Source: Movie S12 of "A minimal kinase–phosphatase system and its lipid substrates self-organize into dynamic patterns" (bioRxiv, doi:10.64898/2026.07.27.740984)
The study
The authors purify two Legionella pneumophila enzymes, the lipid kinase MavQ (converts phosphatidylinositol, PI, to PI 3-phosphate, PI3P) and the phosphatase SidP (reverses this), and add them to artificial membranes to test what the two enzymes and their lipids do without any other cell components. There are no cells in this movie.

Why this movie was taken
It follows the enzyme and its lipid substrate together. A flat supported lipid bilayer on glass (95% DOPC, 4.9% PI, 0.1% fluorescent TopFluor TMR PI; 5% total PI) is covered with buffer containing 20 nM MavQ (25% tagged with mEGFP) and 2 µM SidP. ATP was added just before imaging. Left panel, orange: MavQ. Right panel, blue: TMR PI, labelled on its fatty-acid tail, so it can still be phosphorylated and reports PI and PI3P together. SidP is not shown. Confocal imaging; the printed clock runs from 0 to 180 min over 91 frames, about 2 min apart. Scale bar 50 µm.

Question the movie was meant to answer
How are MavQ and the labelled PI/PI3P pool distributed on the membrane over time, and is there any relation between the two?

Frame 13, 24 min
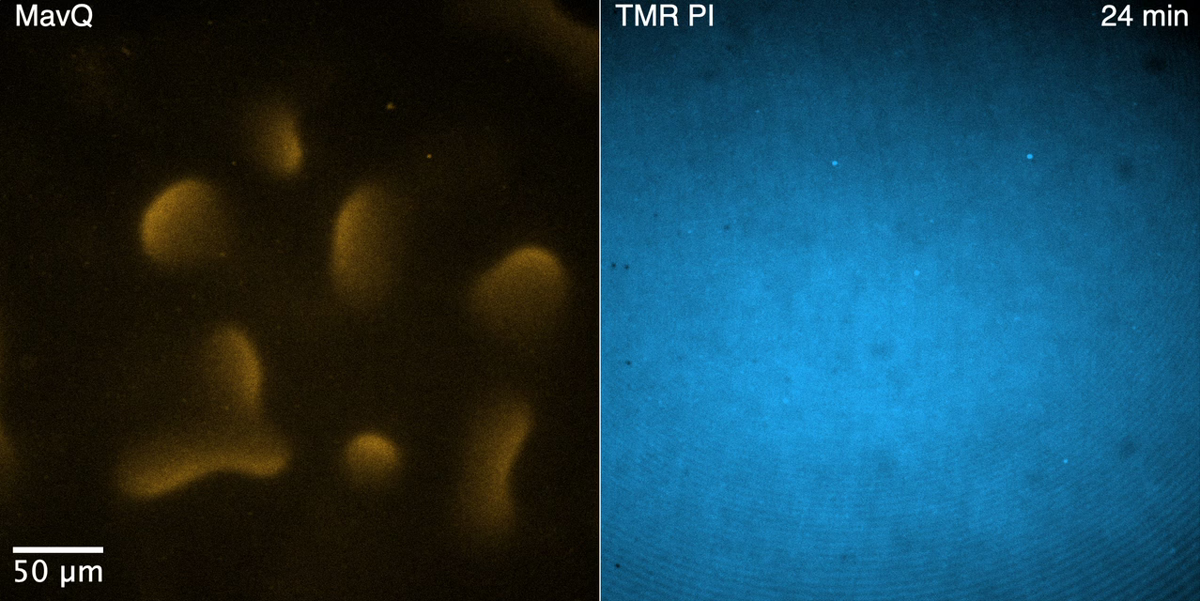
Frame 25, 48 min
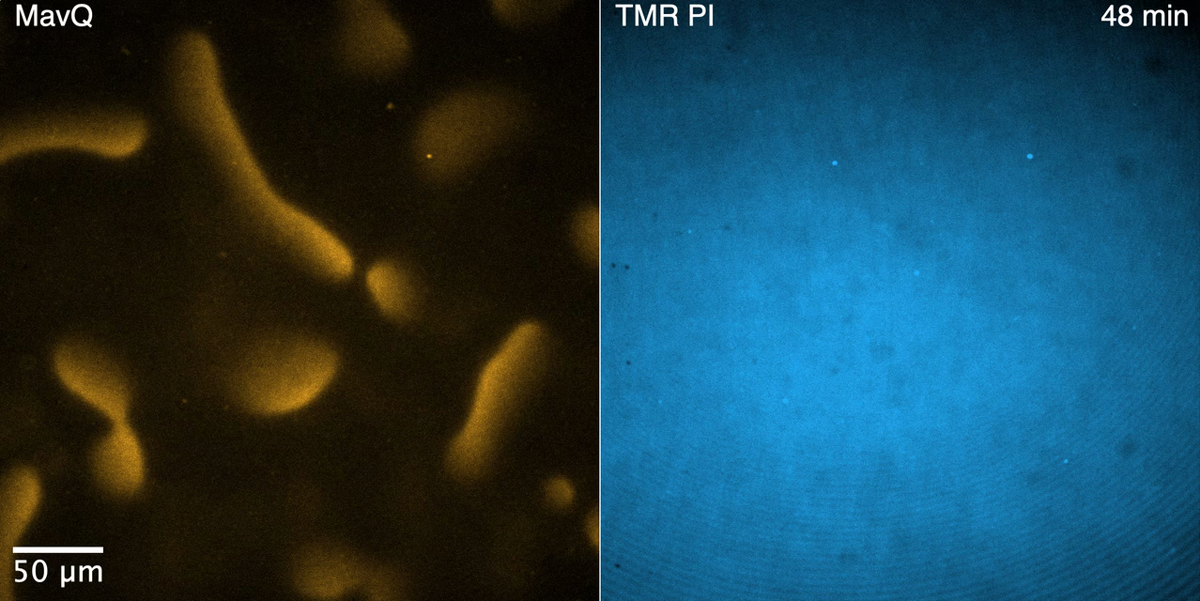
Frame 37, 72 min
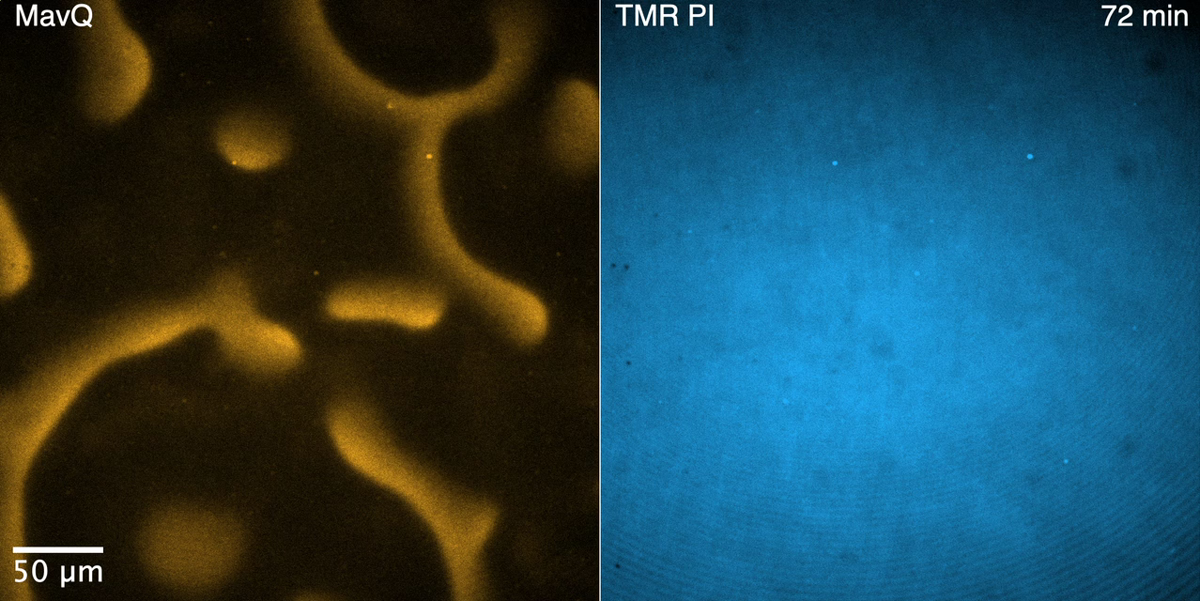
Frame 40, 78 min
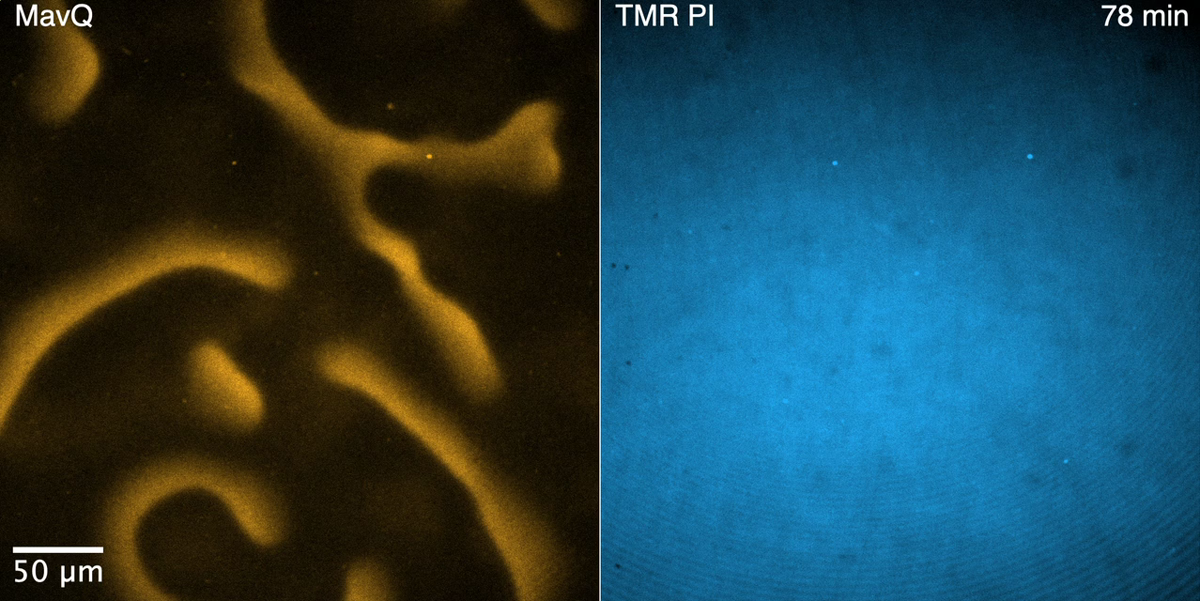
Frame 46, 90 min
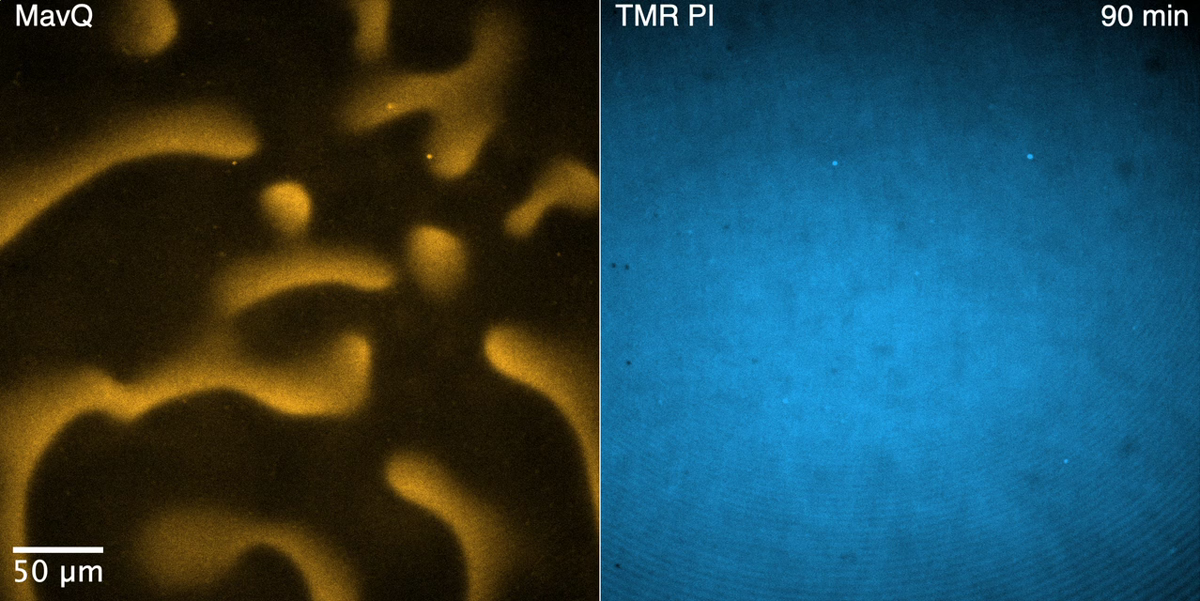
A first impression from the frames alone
The lipid dip becomes shallower while MavQ in the waves becomes denser. By the notes' illumination-corrected readings, labelled PI/PI3P is about 2-3% lower under waves until roughly 112-118 min, about 2-2.5% by 146-152 min and about 2% at 160-180 min. MavQ density rises by about 60% between 24 and 140 min. Within single frames, denser MavQ gives a deeper dip, so simple displacement by crowded protein predicts a deepening dip over time. The opposite trend suggests a second, opposing term that grows. Candidates are PI/PI3P retention by bound kinase partly cancelling the exclusion, adaptation of lipid between leaflets, or growing mEGFP bleed-through into the TMR channel. Retention is attractive because the summary reports TMR PI enrichment under MavQ at 1% PI. The dip may therefore be the net of exclusion and binding rather than one effect. The inference is tentative because the trend is small and display-scaled.

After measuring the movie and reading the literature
Lipid exclusion per bound kinase weakens over time
In this one movie the enzyme pushes aside about 30% less labelled lipid per unit of its own brightness after three hours than at the start, while the dip itself deepens and levels off; the one repeat with the same lipid does not clearly show this, and a lipid the enzyme cannot use does.

The tests that would settle the cause could not be run: raw intensities, a SidP channel, unlabelled MavQ, and PI and PC tracked in one bilayer. The comparisons that could be run went mostly against the proposed mechanism.

MavQ waves push labelled lipid aside by a few per cent. The first reading said this dip becomes shallower as the waves grow denser. It does not: it grows from 2.3% at 16-34 min to about 3.4% from 60 to 148 min, and ends at 2.9 +/- 0.4%, a drop that depends on the estimator. Bound MavQ roughly doubles meanwhile. What weakens is the dip per unit of MavQ, from -1.83 to -1.28% per 100 display units, +0.55 [0.49,0.62], nearly monotonically over eleven windows. Other estimators agree. Mirrored maps give about zero and a synthetic constant slope is recovered. Restricting to low MavQ keeps the decline, so saturation is not the main reason.

The proposed cause was growing retention of PI and PI3P by bound kinase. Retention exists at 1% PI, where lipid is enriched under MavQ. Its growth at 5% is not established. Of two movies of labelled PI at 5%, one declines; S13 stays near -0.9 to -1.0 until the last 20-30 min, when the membrane is almost covered. Of three non-substrate movies, PE (S15) clearly declines, -1.43 to -1.11; TMR PC declines weakly at 5%, near its null scatter, and not at 1%. The late rise in enrichment in the 1% PI movie (+0.34) lies within its mirrored null, up to 0.41. In S13 the PI3P probe per MavQ falls slightly.

Some results oppose my own reading too. The two TMR PC movies drift little, as retention would predict, and S15 late in the run rests on 13% of pixels, though its decline is visible by 86 min. Bleed-through cannot be fully excluded: a trial 5% leak removed the trend over the whole field, though not in the bright half. It would require about twice the true exclusion, and far-red PE drifts without it.

I conclude that exclusion per unit of MavQ fluorescence drifts down in some runs, clearly in 2 of 6 movies, one with substrate and one with non-substrate lipid. Why is unknown; less SidP per MavQ, stacked protein or changing GFP readout are inference. The paper already reports nonspecific exclusion and proposes the two opposing mechanisms. Its heat maps remove slow changes, and MinDE work covers generic exclusion. Only the unexplained drift is left as new, and its weight is small.

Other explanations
1) Growing PI/PI3P retention partly cancelling exclusion (about 17%). For: retention exists at 1% PI (+4 to +5 per 100 units); TMR PC, same dye and channel, drifts little; S12 drifts most. Against: replicate S13 flat for most of the run; non-substrate PE declines; late rise in S16 is within its mirrored null; in S13 the PI3P probe per MavQ falls (0.260 to 0.219) and TMR depends negatively on the probe at fixed MavQ (probe and MavQ correlate 0.86-0.92, so weak). The end-of-run fall in S13 is compatible with it, but sits where coverage is nearly complete.
2) GFP bleed-through (about 8%). A constant leak gives a trend only through the roughly 7% TMR loss. Trial leaks of 2% and 5% reduce the bright-half change from +0.45 to +0.38 and +0.25; over the whole field 5% removed the trend altogether (-3.79 to -3.94), so an unmeasured leak cannot be fully excluded. Against: it would require true exclusion about twice as strong, TMR PC shares the channel and drifts little, and far-red PE drifts.
3) Display offset, vignetting, saturation (about 7%). Offsets keep the trend (27), flat-fielding and MavQ caps keep it (39, 40).
4) Focus or bleaching (low). No steady TMR texture loss (21); GFP bleaching would steepen the slope.
5) Leaflet exchange (low, not testable here).
Remainder: unknown.

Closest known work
Source preprint PMC13483921 (PMC entry opened, only 1,633 characters and no match; preprint PDF read in passages, 12, 16, 33): same exclusion and same two mechanisms; no time course. Nearest independent paper opened: PMC6158289, Ramm 2018, MinDE (passages). Same: a self-organizing protein generically excludes unrelated membrane-attached molecules, contrast depends on densities, gradients build over time. Different: cargo is protein or lipid-anchored streptavidin, with no substrate-binding term. Left as new: only the within-run fall in exclusion per MavQ fluorescence, seen clearly in 2 of 6 movies and unexplained. Ramm 2021 (Nature Physics) and Shih 2019 (Biophys J), cited by the source (33), were not found in my searches and not opened.

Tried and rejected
Mirrored and rotated MavQ nulls (10, 40); MavQ bins and caps (11, 20, 40); polynomial orders 1-5, additive instead of log model (10); frame differencing and lags (21, 22); synthetic constant slope, in S12 (23, before an unrelated later error in that script) and in all six movies, recovered within 0.04 (40); offsets, trial bleed-through, region splits (27, 32). Fixed MavQ specks as a gain standard were inconclusive: some brighten and new ones appear (27). The joint fit made S13 decline by 57% (20); differencing and window-local fits did not (22, 27, 39, 40), so I rejected that apparent replication as a flat-field error from slow, large patterns. S14 bin curves after 116 min discarded for the same reason (11). Not possible here: raw data, SidP channel, PI and PC labelled in one bilayer, unlabelled MavQ.

